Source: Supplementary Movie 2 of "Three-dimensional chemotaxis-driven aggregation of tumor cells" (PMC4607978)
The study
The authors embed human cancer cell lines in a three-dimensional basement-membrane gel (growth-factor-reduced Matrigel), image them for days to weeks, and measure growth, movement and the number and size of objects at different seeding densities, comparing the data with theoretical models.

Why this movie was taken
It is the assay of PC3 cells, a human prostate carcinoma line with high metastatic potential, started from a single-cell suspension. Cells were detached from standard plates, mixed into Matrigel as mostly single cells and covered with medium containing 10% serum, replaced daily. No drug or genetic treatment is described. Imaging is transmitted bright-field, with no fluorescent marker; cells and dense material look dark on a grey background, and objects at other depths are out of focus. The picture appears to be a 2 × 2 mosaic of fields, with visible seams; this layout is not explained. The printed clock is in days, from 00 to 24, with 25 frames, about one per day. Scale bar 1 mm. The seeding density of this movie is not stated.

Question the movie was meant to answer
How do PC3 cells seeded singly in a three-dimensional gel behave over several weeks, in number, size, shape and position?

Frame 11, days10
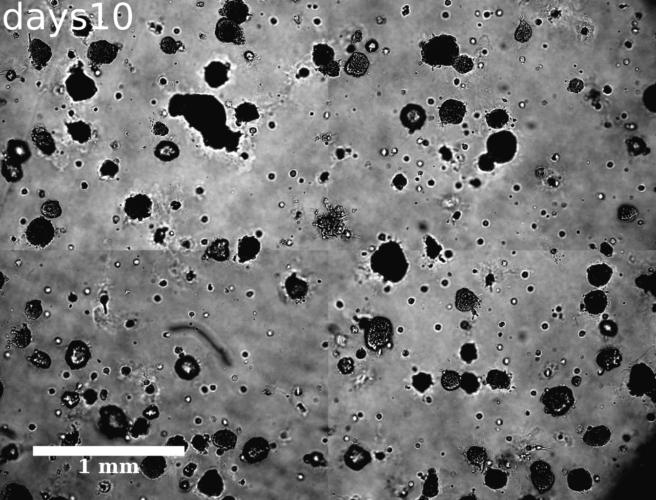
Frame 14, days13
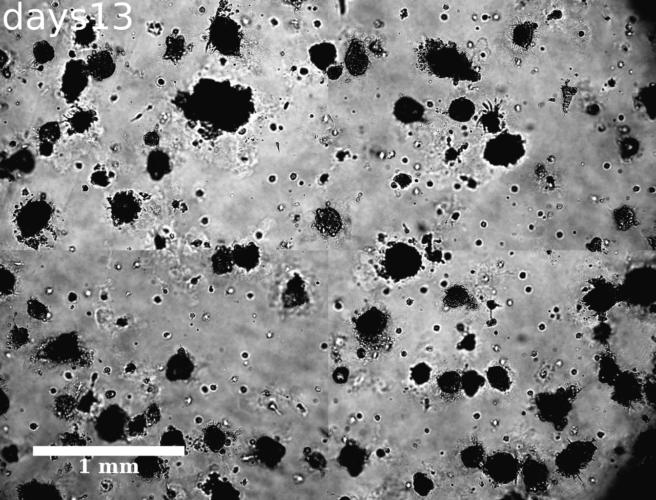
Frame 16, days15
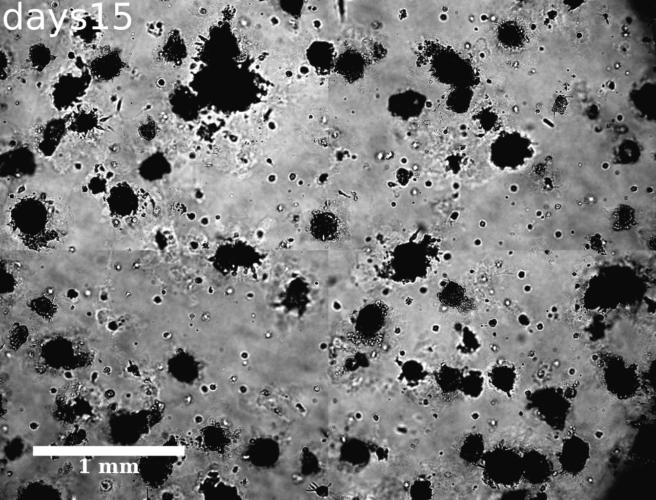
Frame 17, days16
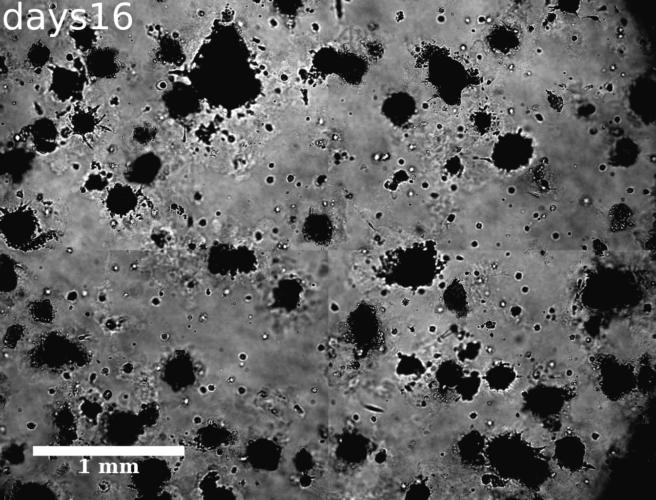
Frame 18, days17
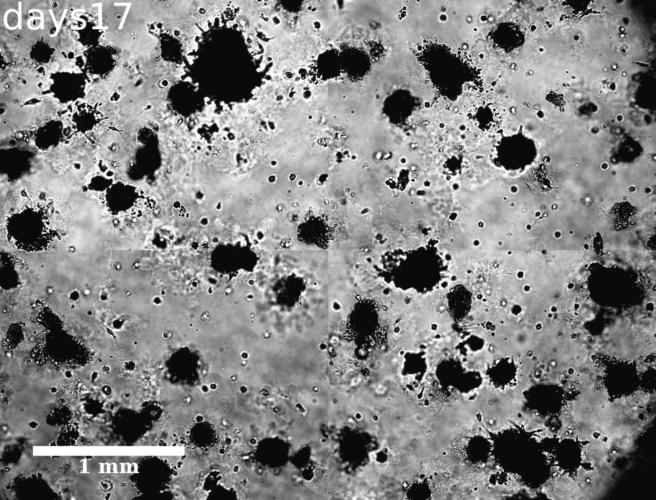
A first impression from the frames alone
Two clusters fuse, act as one body for days, then divide again into two of similar size. Seen: the granular and dark clusters touch by day 13, form one spiky mass on day 14 and a compact oval or rectangle on days 15 to 19. Two bodies appear on day 20, are in contact on day 21 and are clearly apart by days 23 to 24. Each daughter is broadly like one original partner in size and position. Known: full cell mixing in a liquid-like aggregate would erase the original boundary. Inference: the partners may never have mixed, leaving a hidden weak interface that reopens under traction. If so, a rounded outline does not prove tissue-level fusion in these cells.

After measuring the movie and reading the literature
Two touching tumour clusters part without rounding up
In one movie, one pair of prostate cancer clusters looked joined for about a week, kept an oblong outline, and then came apart as two clusters; whether they had really merged, merely stuck together, or partly overlapped in depth cannot be told from these images.

What cannot be tested comes first: there is no label, no depth series and no stain, and frames are a day apart. Mixing, adhesion, a hidden interface and the cause of parting are therefore inferences, and the count is one pair.

The behaviour itself is there. Two PC3 clusters of similar size share one dark silhouette from day 13, start to reopen on day 20 and are clear of each other on days 23 and 24. Three thresholds agree on the final separation, drift is a few pixels, and the local mosaic seam runs the wrong way to create the gap.

'Fused' is too strong. Two equal spheres becoming one would turn round and lose about a fifth of their projected area. On contact this pair's area equalled the sum of its partners, and its aspect ratio stayed between 1.42 and 1.78 on all six joined days, with a shallow waist to day 17. In the same movie three clusters joined about day 8 and reached an aspect ratio of 1.06 by day 11, so rapid rounding is possible for these cells, although that single control was earlier and its clusters smaller.

Several measurements point the other way. The outline was slowly rounding from day 15 to day 19, and the waist was gone on days 18 and 19. A second slow pair also rounded partly, to 1.35 by day 19, and had not parted. Joined area was about ten per cent below the growth line on four of seven days, which allows some overlap or compaction. The left cluster's edge was softer than the right's before contact, and another neighbouring pair was flagged as splitting three times, as silhouettes that merely touch would be. Overlap at different depths is thus a serious rival.

The best reading remains incomplete joining: adherent neighbours that largely kept separate bodies and later moved apart, at about even odds. One neighbour opened unequally in the same interval, which hints at late culture conditions but cannot establish them. The other four movies gave no clear repeat, and none is a fair test: two lines hardly join, one movie is short and one is too dense.

The paper describes joining followed by rounding and late detachment of single cells; I found no mention of joined clusters separating. The nearest case I opened is an antibody-treated melanoma bridge that failed and parted. What is left as new is small: one untreated PC3 pair with week-long apparent contact, a caution against reading touching silhouettes as merged tissue.

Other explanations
1. Overlap or touching in projection at different depths, little or no adhesion: about 30%. For: different optical texture on days 9-13; left edge softer than right before contact (0.30-0.32 against 0.34-0.47, days 10-12); area deficit up to about 10%; the detector also finds another neighbouring pair near (340,58) flagged as splitting three times (days 14-15, 19-20, 21-22), which is what silhouettes that merely touch would do. Against: bridges span the gap on days 20-22, and edges are similarly sharp on day 20 (0.32 and 0.33). Not excluded.
2. True fusion with mixing, then fission: about 15%. For: waist lost on days 18-19, slow rounding. Against: two lobes near original proportion (48:52 on day 12, 55:45 on day 24), midline unchanged. Not excluded.
3. Stitching, drift, threshold or repeated-frame artefact: under 5%.
Trigger (culture decline, softened gel, traction): untested. The paper notes that cells suffer after three weeks and single cells detach.

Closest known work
Nearest opened: PMC5338862 (passages): melanoma in Matrigel under anti-CD44, one bridge failed to pull aggregates together and the cells separated at 52 h. Same: failed joining then parting. Differs: antibody-treated, a brief bridge. Left as new here: untreated PC3, broad contact in projection for about a week, 1 pair.
PMC10483614 (passages): follow-up of this assay in many lines including PC-3; joining, reshaping, compaction to a spheroid, labelled mixed aggregates. No re-separation in the passages returned; its mixing results were not read in full, which is the main literature gap.
PMC4366230 (passages): coalescing tumour aggregates in Matrigel with probing, retracting cells; no re-separation of aggregates in passages returned.
PMC7387529 (opened, search words not matched; abstract): spheroid fusion departs from the liquid-drop picture.
PMC8358442, PMC8596109 (not opened; abstracts): coalescence depends on spheroid state; cartilage-cartilage interfaces lack cells.
Arrested coalescence of cell aggregates is a concept I recall; searches did not return a paper on it.

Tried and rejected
Seam, drift, threshold and repeated frames: do not explain it. Automatic split counting: 39 raw split and 55 raw merge candidates in main; it finds this pair, but many are at edges or flicker between frames and they were not sorted one by one, so no rate is claimed. Edge sharpness for depth: inconclusive. Texture matching of daughters to partners: impossible once both are saturated. First reader's claim that a rounded outline does not prove fusion: not tested by this pair, which never became round.

